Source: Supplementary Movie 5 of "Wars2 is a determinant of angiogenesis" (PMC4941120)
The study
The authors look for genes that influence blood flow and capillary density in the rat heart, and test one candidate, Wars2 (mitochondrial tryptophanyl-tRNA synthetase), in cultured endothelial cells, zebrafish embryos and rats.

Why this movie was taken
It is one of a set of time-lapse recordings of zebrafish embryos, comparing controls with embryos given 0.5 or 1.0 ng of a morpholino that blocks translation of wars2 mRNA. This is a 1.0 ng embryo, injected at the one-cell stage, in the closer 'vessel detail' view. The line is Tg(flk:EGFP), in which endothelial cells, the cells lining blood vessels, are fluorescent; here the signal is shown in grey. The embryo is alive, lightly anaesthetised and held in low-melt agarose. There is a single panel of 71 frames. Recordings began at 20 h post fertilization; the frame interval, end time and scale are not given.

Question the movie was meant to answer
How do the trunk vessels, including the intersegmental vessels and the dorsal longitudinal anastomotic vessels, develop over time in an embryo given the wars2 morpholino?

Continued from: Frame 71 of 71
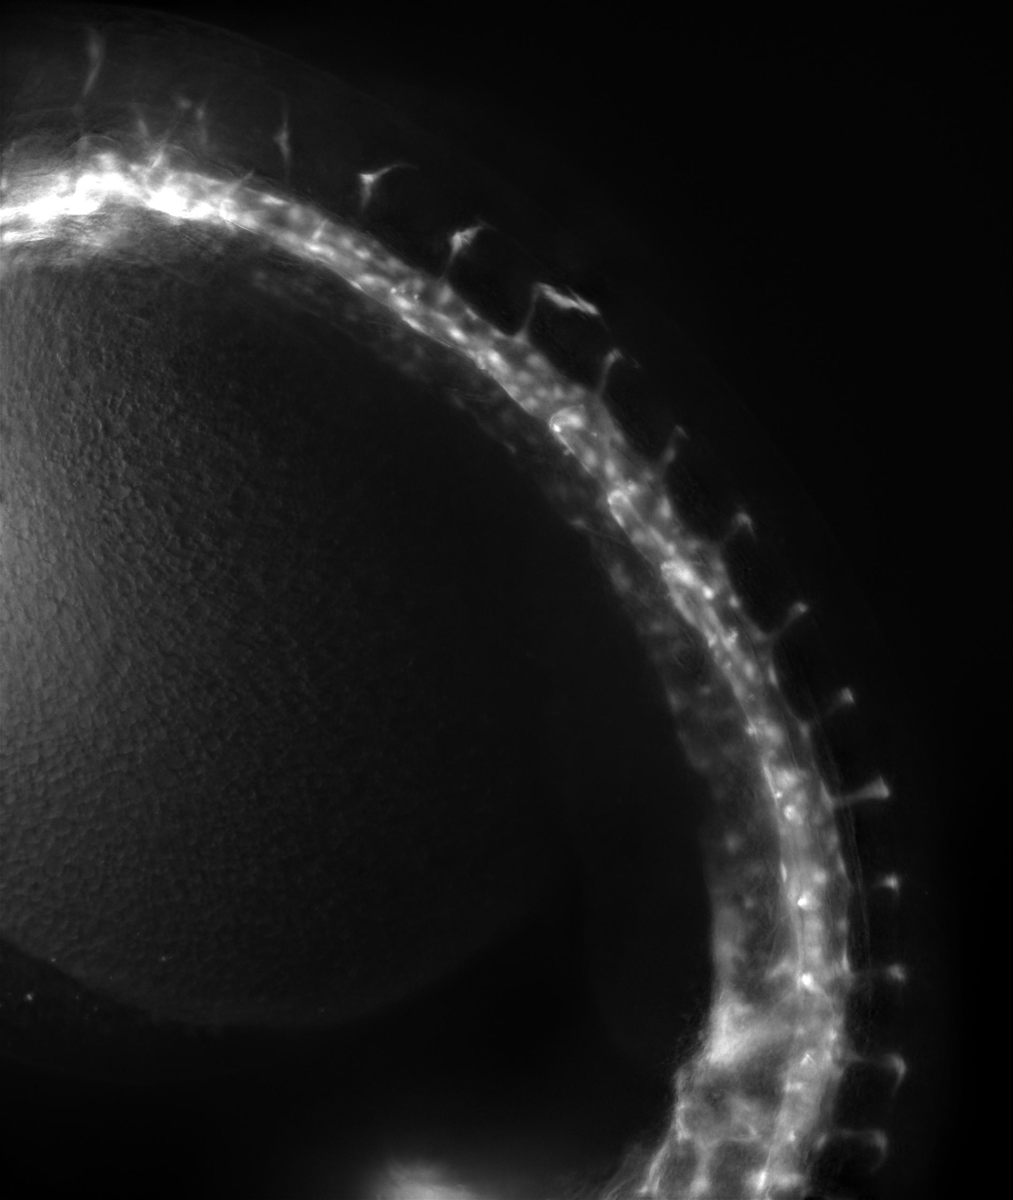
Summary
Trunk vessels form in two steps: endothelial cells assemble the aorta and vein, then tip cells sprout between somites, climb dorsally, branch and fuse into the dorsal longitudinal vessels. In normal embryos VEGF, Notch and repulsive cues pattern this growth. Times are frame numbers, because only the start (20 h post fertilization) is known.

At frame 1 this morphant had an axial cord with a few mid-trunk spikes. By frames 6–13 tip cells formed a regular series spreading tailward, and by frames 19–24 more sprouts were visible toward the head. From about frames 14–24 most mid-trunk and posterior sprouts kept knobbed or hooked tips on short stalks, gaining little height while still changing shape. Some anterior sprouts climbed further (frames 30–45). One mid-trunk tip cell grew a fine filament that bridged to its headward neighbour (about frames 39–49), then withdrew. Axial and tail endothelium kept remodelling to frame 71. Sprouting therefore started and persisted, but ascent and fusion largely failed, probably because growth needs mitochondrial translation.

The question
In this wars2 morphant, intersegmental vessels began as regularly spaced sprouts (frames 6–24), but most stalled partway, and no dorsal longitudinal anastomotic vessel was visible by frame 71. Frames 24, 45 and 71 show the stall best. In the study's control recordings, sprouts near frame 14 were also bent at mid-height, but by frames 24–28 most had reached the dorsal level, and a nearly continuous dorsal vessel was present by frame 36. The stall, not the bend, is therefore the abnormal part. The dose is uncertain: the movie labelled 0.5 ng vessel detail shows this same embryo at higher magnification, while the one labelled 0.5 ng whole embryo resembles a detail of the other 1.0 ng embryo, so two labels are probably exchanged and this may be a 0.5 ng embryo. The movie describes this embryo clearly but answers only partly whether wars2 loss causes the defect: without a rescue, frame interval or end time, general delay and morpholino toxicity remain possible. Neither lumen formation nor blood flow can be judged.

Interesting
1. Stalled tip cells stay active: they reshape, bear filopodia and even bridge a whole segment without climbing (frames 19–71). Protrusion may need less respiration than growth or division, since glycolysis is needed for tip-cell differentiation while respiration also serves proliferation in cultured endothelium [PMC6717205]; or a barrier near the horizontal myoseptum may block them. The observation is secure, the cause uncertain. Nuclear and somite markers, plus transplanting morphant endothelial cells into normal hosts, would separate these.

2. Two bright dorsal cells appear without complete stalks (frame 1), and both later seem joined to the cord (frames 6–13 and 24). They may be precocious tip cells with thin stalks, or separate cells captured by sprouts. Confidence is moderate for the links and low for their origin. Confocal stacks with photoconversion could trace them.

3. Some anterior sprouts climb while posterior ones stall (frames 30–71), and one is joined by an oblique process whose tip comes to lie beside it (frames 37–54). Older segments may have grown before maternal protein ran out, or may simply be more mature. Confidence is moderate, since focus varies. Segment-matched controls and maternal-zygotic mutants would test this.

